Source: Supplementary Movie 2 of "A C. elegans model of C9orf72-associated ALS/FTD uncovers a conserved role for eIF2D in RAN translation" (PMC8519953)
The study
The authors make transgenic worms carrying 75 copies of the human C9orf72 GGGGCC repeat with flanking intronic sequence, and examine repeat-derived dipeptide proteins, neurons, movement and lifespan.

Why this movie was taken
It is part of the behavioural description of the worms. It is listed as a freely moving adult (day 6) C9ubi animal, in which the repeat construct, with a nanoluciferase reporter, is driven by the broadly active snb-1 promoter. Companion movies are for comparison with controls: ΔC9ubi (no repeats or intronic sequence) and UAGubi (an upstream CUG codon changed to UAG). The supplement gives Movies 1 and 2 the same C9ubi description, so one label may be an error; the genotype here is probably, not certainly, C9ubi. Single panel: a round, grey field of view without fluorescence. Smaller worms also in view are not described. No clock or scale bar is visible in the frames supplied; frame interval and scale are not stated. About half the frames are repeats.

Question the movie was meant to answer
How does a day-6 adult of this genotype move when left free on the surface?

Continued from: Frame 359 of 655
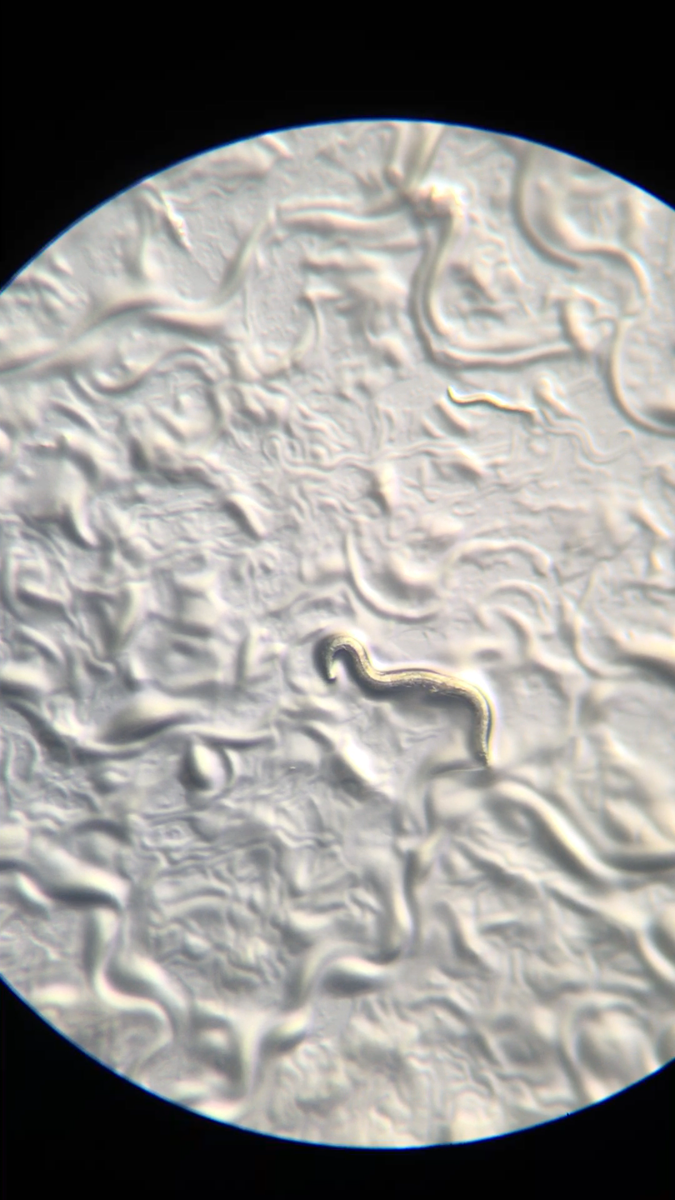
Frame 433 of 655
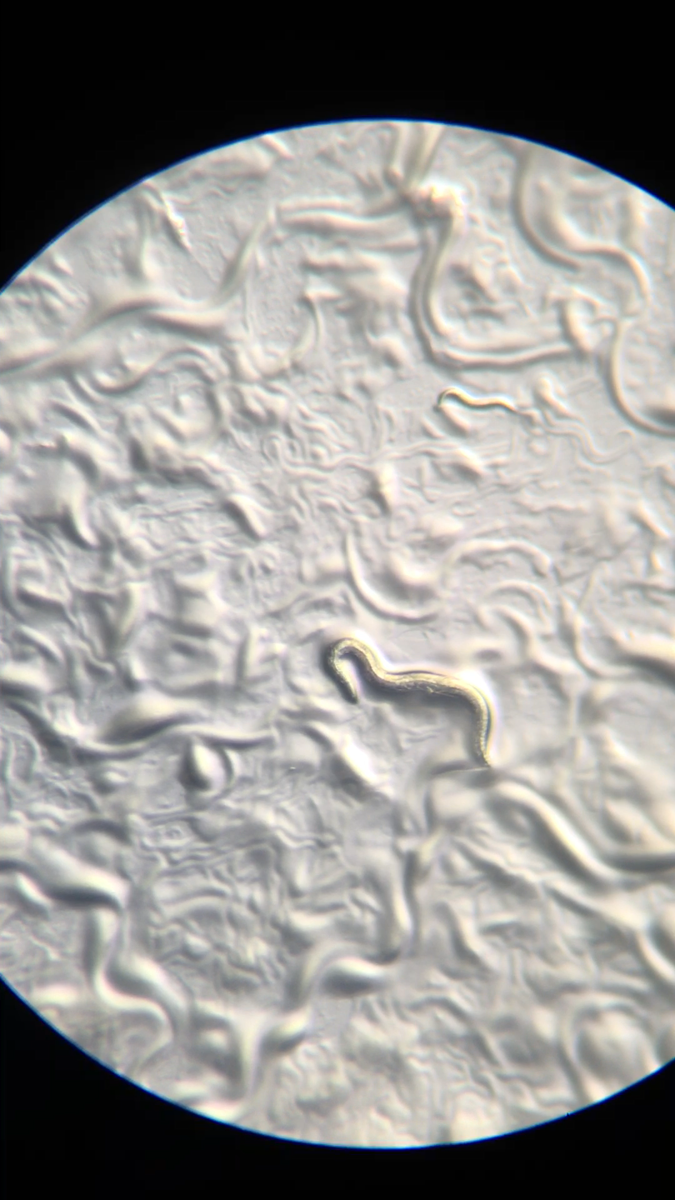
The adult is probably switching from backing up to a slow forward push. The probable head keeps withdrawing briefly, then the free arm of the hook lengthens and its tip advances back along the trunk's inner side. Meanwhile the hook's crest and the opposite bend behind it shift slightly toward the rear, and mid-body granules creep slightly headward.

Bends passing tailward while tissue moves headward is the forward-crawling pattern, which in wild-type worms follows a shift from A-type to B-type motor-neuron drive, with proprioceptive coupling carrying the wave back. Here the wave is clear only in the front half; the rear hardly moves, so most of the head's advance comes from tissue fed around the hook rather than whole-body travel.

The extended tip is bluntly rounded, which favours calling it the head and makes the tail alternative from the last note less likely. Direction switching therefore seems preserved, with weak propulsion of unresolved cause. The small worm advances and curls its leading end into a new bend.

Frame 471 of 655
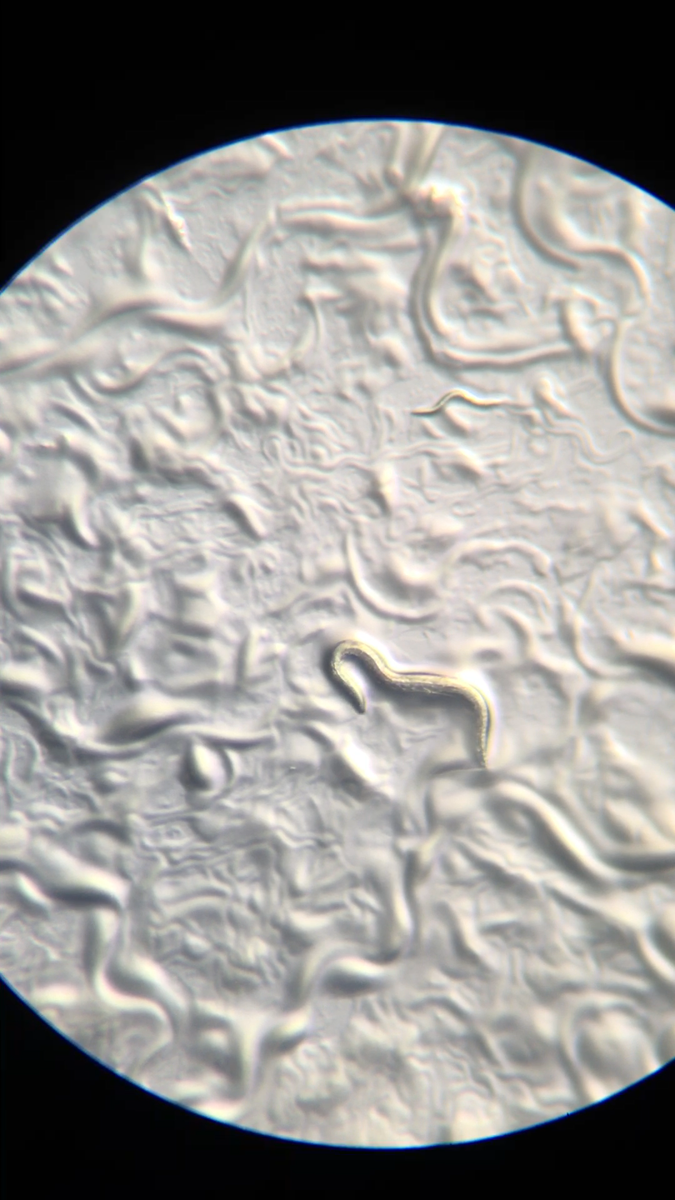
The adult keeps up its slow forward push, and a new opposite bend is probably starting at its head. The tip lengthens along the inside of the hook, swings slightly toward the trunk midway, then near the end turns away from it, giving the free arm a slight S-shape. The hook's crest and the bend behind it shift a little farther tailward, and mid-body texture appears to creep headward.

A fresh head bend ahead of older bends moving tailward is what forward crawling requires. In wild-type worms, head motor neurons set the bend and B-type motor neurons, coupled by proprioception, pass it back. That supports the forward switch and the head assignment, although a brief foraging swing could also turn the tip. The rear bend shifts only slightly, so most of the advance is still anterior and thrust stays low, for the same unresolved reasons.

The small worm opens its front bend and extends its leading end to the other side, advancing.

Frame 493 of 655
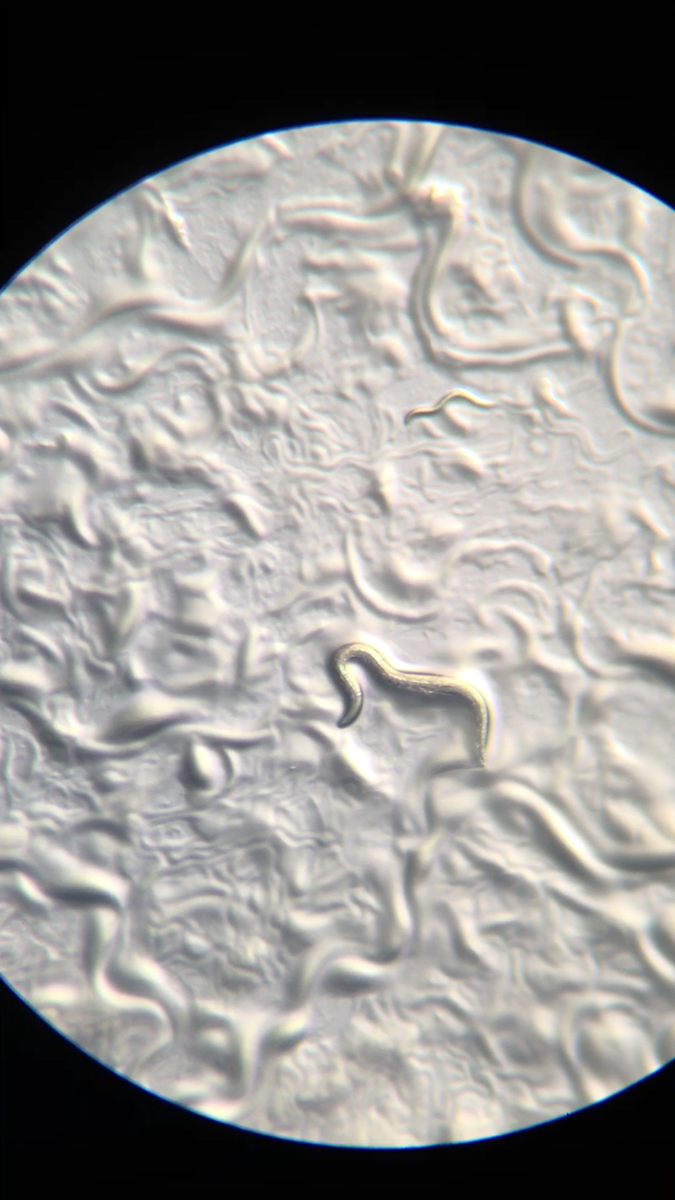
The adult carries its slow forward push on, and the bend that was only starting at its head is now established. The head lengthens beyond the hook and sweeps steadily away from the trunk, so the head and neck form a clear S. The hook opens slightly, and its crest and the opposite bend behind it shift a little farther tailward. This weakens the brief-foraging explanation I left open, because the head bend persists and grows as the older bends move back.

Head and neck muscle has probably switched its contracting side while B-type motor neurons pass the earlier bends rearward. The end segment looks smoother than the granular body behind it, as expected if the pharynx lies ahead of the granule-filled intestine, which modestly supports the head assignment.

The rear keeps its posture and the far end barely moves, so forward patterning is present but whole-body thrust is still small, for unresolved reasons. The small worm advances slightly, curving its leading end.

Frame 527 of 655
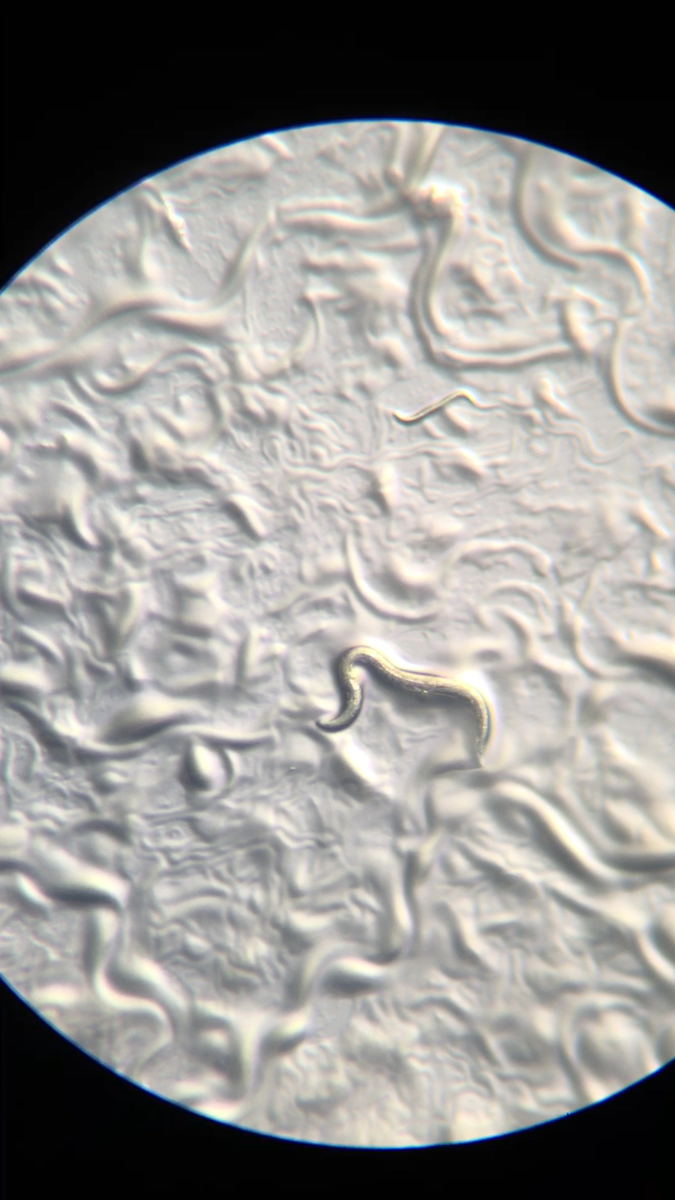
The adult keeps pushing slowly forward, and its new head bend deepens and moves back into the neck. The probable head advances and sweeps farther from the trunk, while the older hook's crest slips a little toward the rear. Mid-body granules move slightly headward, and granule-rich tissue now extends farther past the hook, so body is being fed through the bend as well as reshaped.

The sweep is uneven: the tip flexes outward, partly straightens as the neck advances, then flexes outward again. This probably reflects small exploratory movements superimposed on the main bend; in wild-type worms, head circuits can drive such movements while B-type motor neurons carry the larger wave tailward.

The far end is also drawn a short way headward out of its furrow, leaving a thin empty groove, so the push now moves the whole body, though by only a few percent of its length. That agrees with preserved forward patterning and low thrust, without identifying the repeats as the cause. The small worm extends forward, then curls its leading tip.

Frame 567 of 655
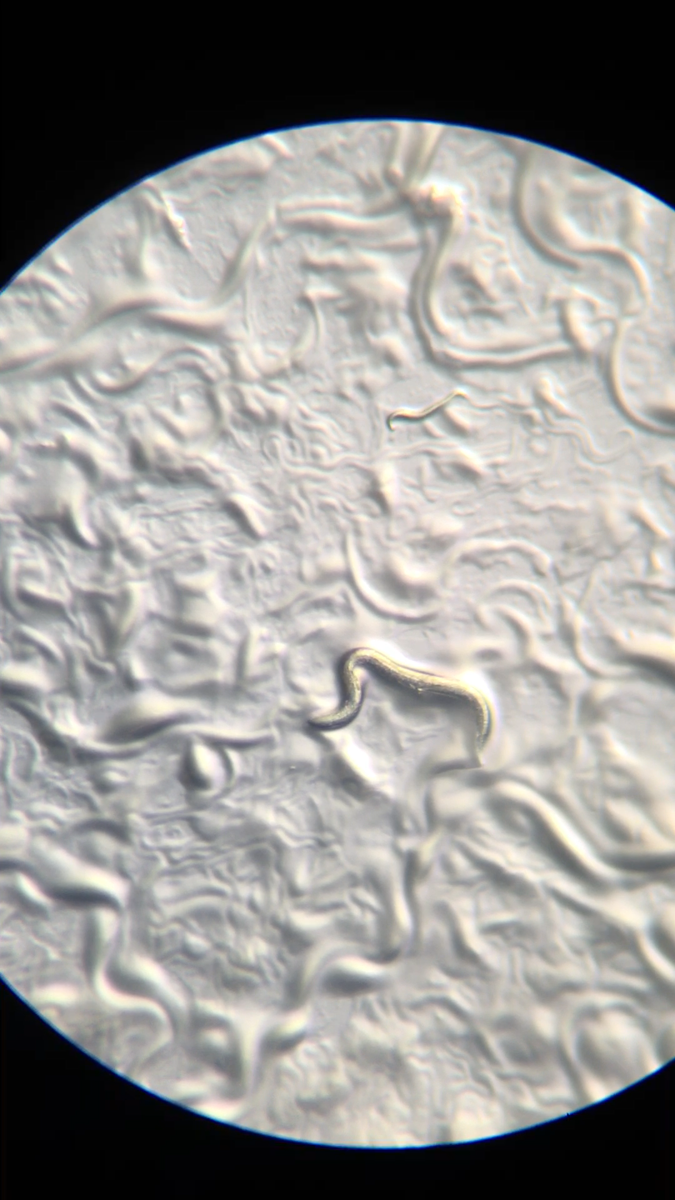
The adult continues its slow forward push, moving the newest bend out of its head and back into the neck. The tip first flexes a little farther to the side, then straightens and reaches outward. After this early reach it nearly stops, although the neck bend and the hook's crest end slightly nearer the tail than before. A bright mark at the mid-body edge, possibly the vulva, moves a short way headward and the far end withdraws by about the same small distance, so the whole body is being drawn along and not just the head extended.

These opposite movements of bend and tissue again fit B-type motor neurons driving contraction on alternating sides, with proprioceptive coupling linking neck and trunk. The rear bend keeps its place on the surface while tissue slides through it, so the rear follows its groove with little slip. Patterning persists with low thrust, a combination that age, repeat-related weakness or ordinary slow behaviour could each explain.

The small worm inches forward and bends its leading end sharply.

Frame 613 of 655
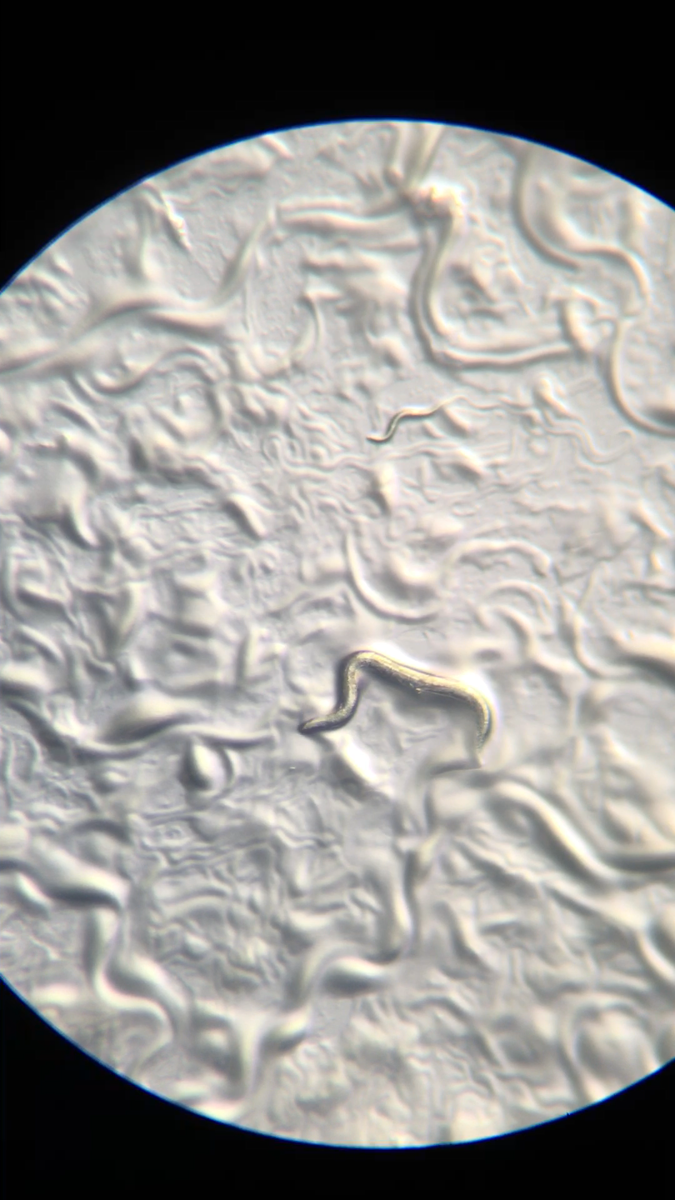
The adult's forward drive is fading, while its head is probably starting the next half-cycle. The head first flexes twice toward the side of the existing neck bend, with a brief reach outward between. It then swings quickly across to the other side and ends extended, with a slight opposite curve near the tip. Meanwhile the neck bend opens without clearly moving back, and the hook's crest slips slightly tailward.

The repeated flexions look like exploratory head movements superimposed on a slower body wave. The final swing suggests that head muscle has switched its contracting side, as head motor neurons do in wild-type worms to seed each new bend, but it came so late that I can't tell whether it will persist.

The bright mid-body mark moves barely, if at all, headward and the rear holds its posture, so lively head activity still yields little trunk thrust. The small worm, by contrast, passes its front bend back as it advances, though it remains no genotype control.

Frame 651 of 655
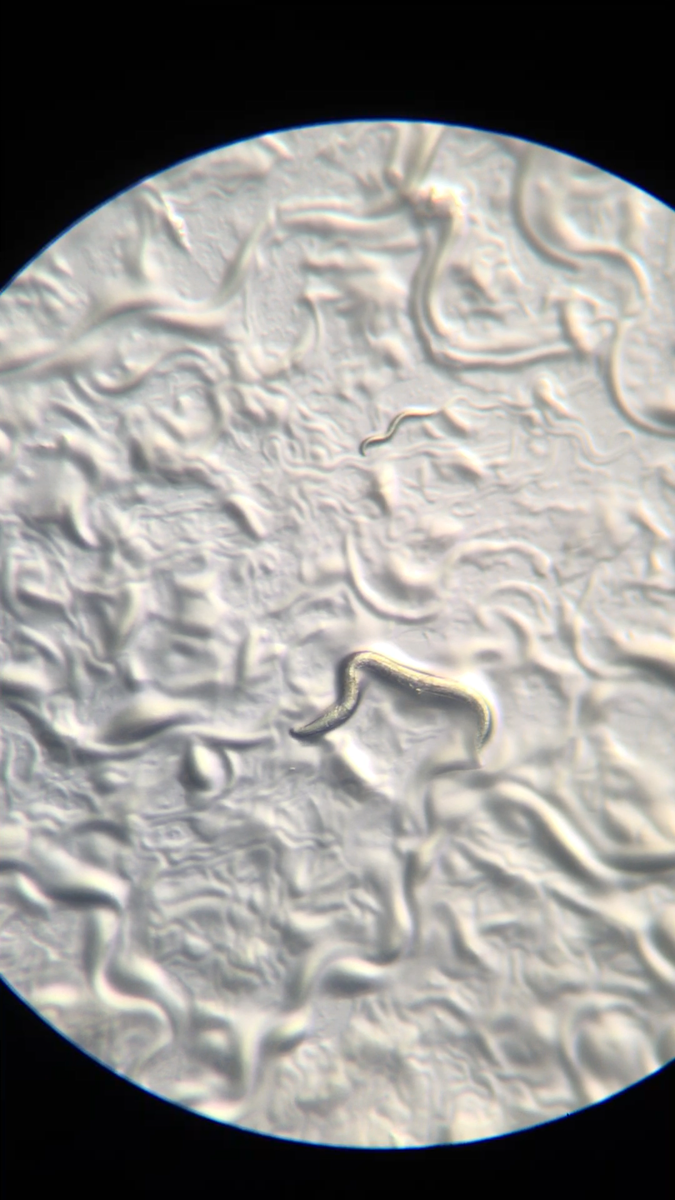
The adult's forward drive is almost stalled, and its head has not committed to the next half-cycle. Early on, the head swings a little farther away from the neck bend's inner side and is then held nearly straight. Near the end its tip reaches slightly forward and flexes back toward that inner side. This weakens my suggestion that a new opposite bend was being seeded; the swing now looks more like exploratory head movement.

The neck bend opens, and it and the hook's crest sit a touch farther tailward, so some bend propagation through B-type motor neurons probably continues. However, the bright mid-body mark and rear stay in place, so neck muscle relaxation is reshaping the front without moving the trunk.

Over the movie the animal switches bends and probably direction, yet gains little travel. Without controls or a frame interval, that cannot be assigned to the repeats, age or normal dwelling. The small worm advances and curls its leading tip into a new bend.

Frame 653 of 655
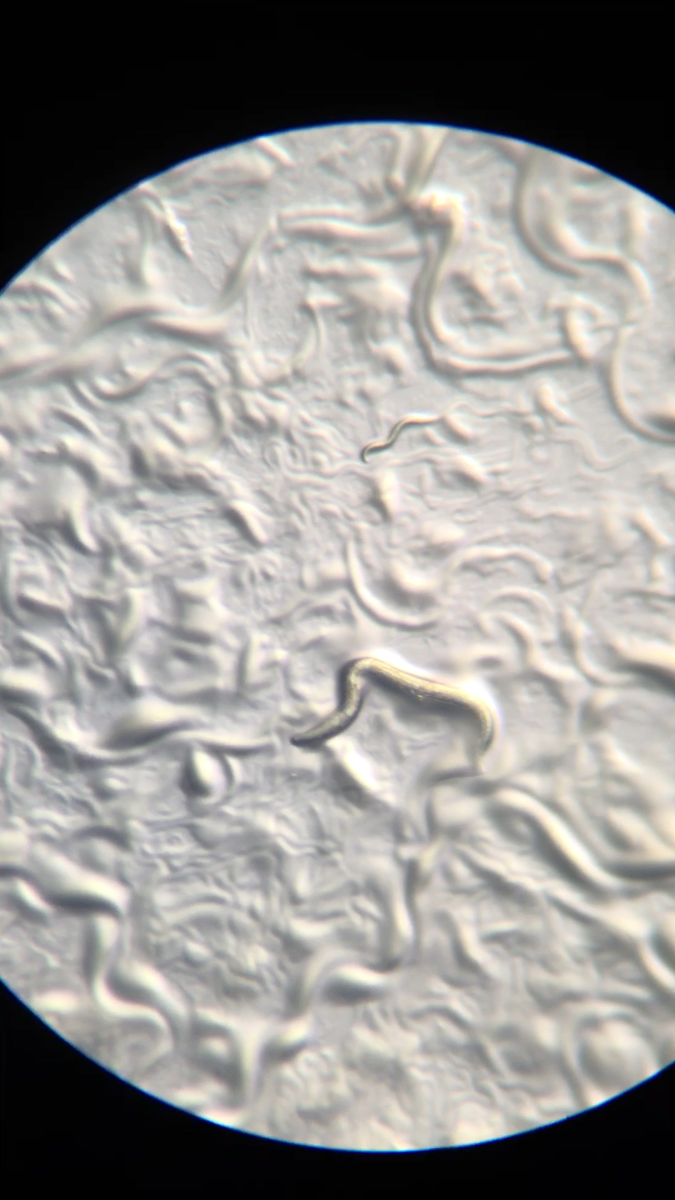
The adult holds its posture over this very short interval, with no resolvable crawling or new head bend. The worms and surface furrows shift together, so the apparent displacement is movement of the field rather than thrust. Relative to the surface, the head keeps its slight flexion, the neck bend and hook keep their places, and the bright mid-body mark and rear do not measurably advance.

Body-wall muscle is probably maintaining the existing bends, perhaps helped by the groove and the body's stiffness, but so brief a hold cannot distinguish sustained motor drive from passive support. It neither confirms that bends are still travelling tailward nor shows that forward drive has stopped. The small worm also keeps nearly the same posture, so stillness here is not evidence of a defect specific to the adult or to the repeats.

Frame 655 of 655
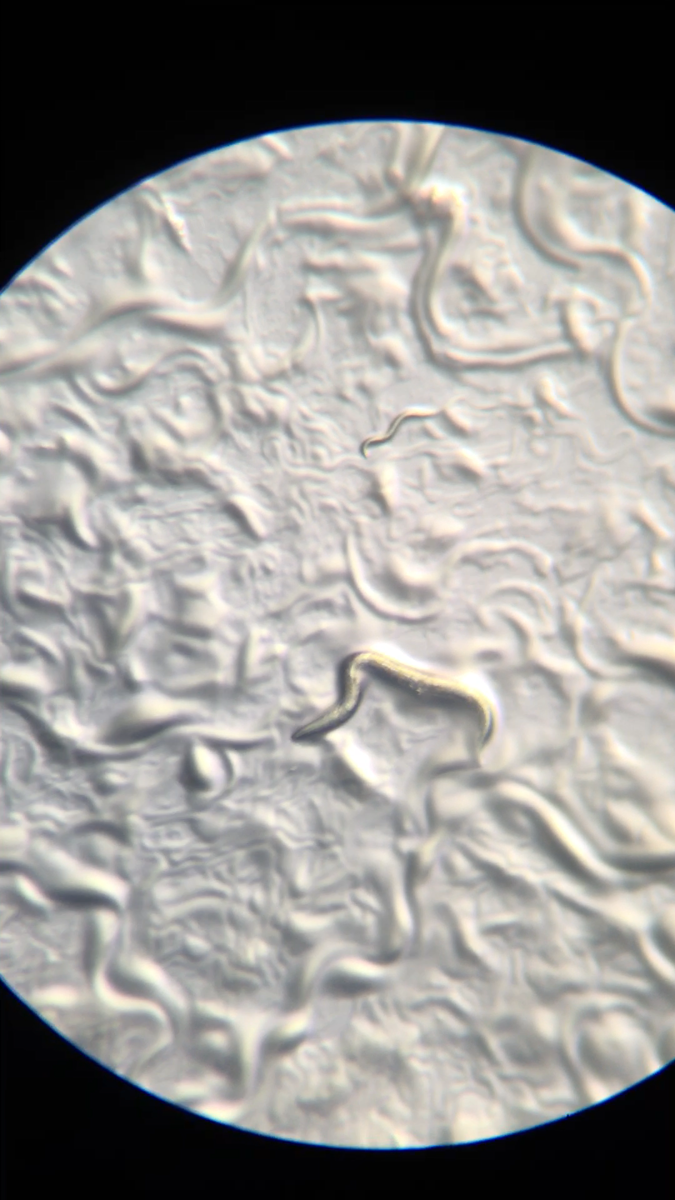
The adult probably relaxes the small flexion at its head tip while the rest of the body holds still. The tip, which had been turned toward the inner side of the neck bend, now lies almost in line with the head. The neck bend, the hook's crest, the bright mid-body mark and the rear shift only with the surface furrows, so there is no measurable crawling.

Muscle near the nose has probably eased on the flexed side, fitting the exploratory head movements seen before rather than a new body wave, though a slight change in focus could exaggerate the straightening. The end also looks more pointed now, so the head assignment stays probable rather than settled.

The movie therefore ends with the anterior still mobile and the trunk nearly stationary. The animal can form, pass on and release bends, but turns little of that activity into travel; whether the repeats contribute needs the control movies. The small worm hardly changes.

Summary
A worm crawls by contracting dorsal and ventral body-wall muscle alternately, while motor neurons and proprioceptive coupling pass each bend along the body and the surface turns the wave into thrust. This adult did all of this, but slowly and with little net result. If the active end is the head, it first crept forward by about 3% of a body length (frames 1–57) and paused. It then made one long, slow reversal (107–359): bends moved toward the head, the first hook left at the tip (271–287), and the next bend became a hook on the opposite side (319–359). Tissue moved backward mainly in the middle of this period (249–271). By frame 433 it had probably switched to forward drive: a new head bend formed (471–493) and moved into the neck (527–567), older bends shifted tailward, and the far end was drawn out of its furrow (493–567). The drive nearly stalled by 613–655, with mostly the head still active. The bright mid-body mark, possibly the vulva, ranged over only about 8% of a body length and ended where it was at frame 1, so forward and backward travel cancelled.

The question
Partly answered. The day-6 adult is not paralysed: it forms, releases and passes on bends and probably changes direction twice, forward to backward to forward, yet gains no ground. Over a similar number of frames, the adult of Movie 1, which carries the same C9ubi label, and the UAGubi adult of Movie 3 each crawled forward by about one and a half body lengths. Those surfaces are smoother and marked by clean tracks, and Movie 1 may be mislabelled, so three single animals cannot show that the repeats cause the low travel. Wild-type worms dwelling on food also keep a low speed and alternate often between forward and backward movement with little displacement (PMC2762077). Ageing would look similar too. Absolute speed cannot be given without a frame interval and scale. Which end is the head is probable, not certain.

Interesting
First, bends travel along the body in both directions while the trunk hardly moves (107–359, 433–567). The far end is carried along by small amounts, so it is not fixed. I am fairly sure of this pattern and unsure of the cause: weak muscle, weak drive, competing forward and backward drive, or normal dwelling. Calcium imaging of A- and B-type motor neurons and muscle, plus optogenetic muscle stimulation in C9ubi and ΔC9ubi worms, would separate failed drive from failed contraction.

Second, the front bends slid over the surface while tissue moved the other way (249–271), but the rear bend kept its place as tissue passed through it (527–567). Wave motion is therefore lost as slip mainly in front. I am moderately sure. Tracking curvature and body landmarks together on agar of different stiffness would measure thrust per wave in each genotype.

Third, the small worm, probably a larva, travelled about two of its own body lengths while the adult went almost nowhere (1–651). The surface therefore permits crawling by a worm that size, but its genotype is unknown. Following genotyped worms from larva to day 6, on one kind of surface and both on and off food, would test whether travel declines faster in C9ubi or whether this adult was simply dwelling.

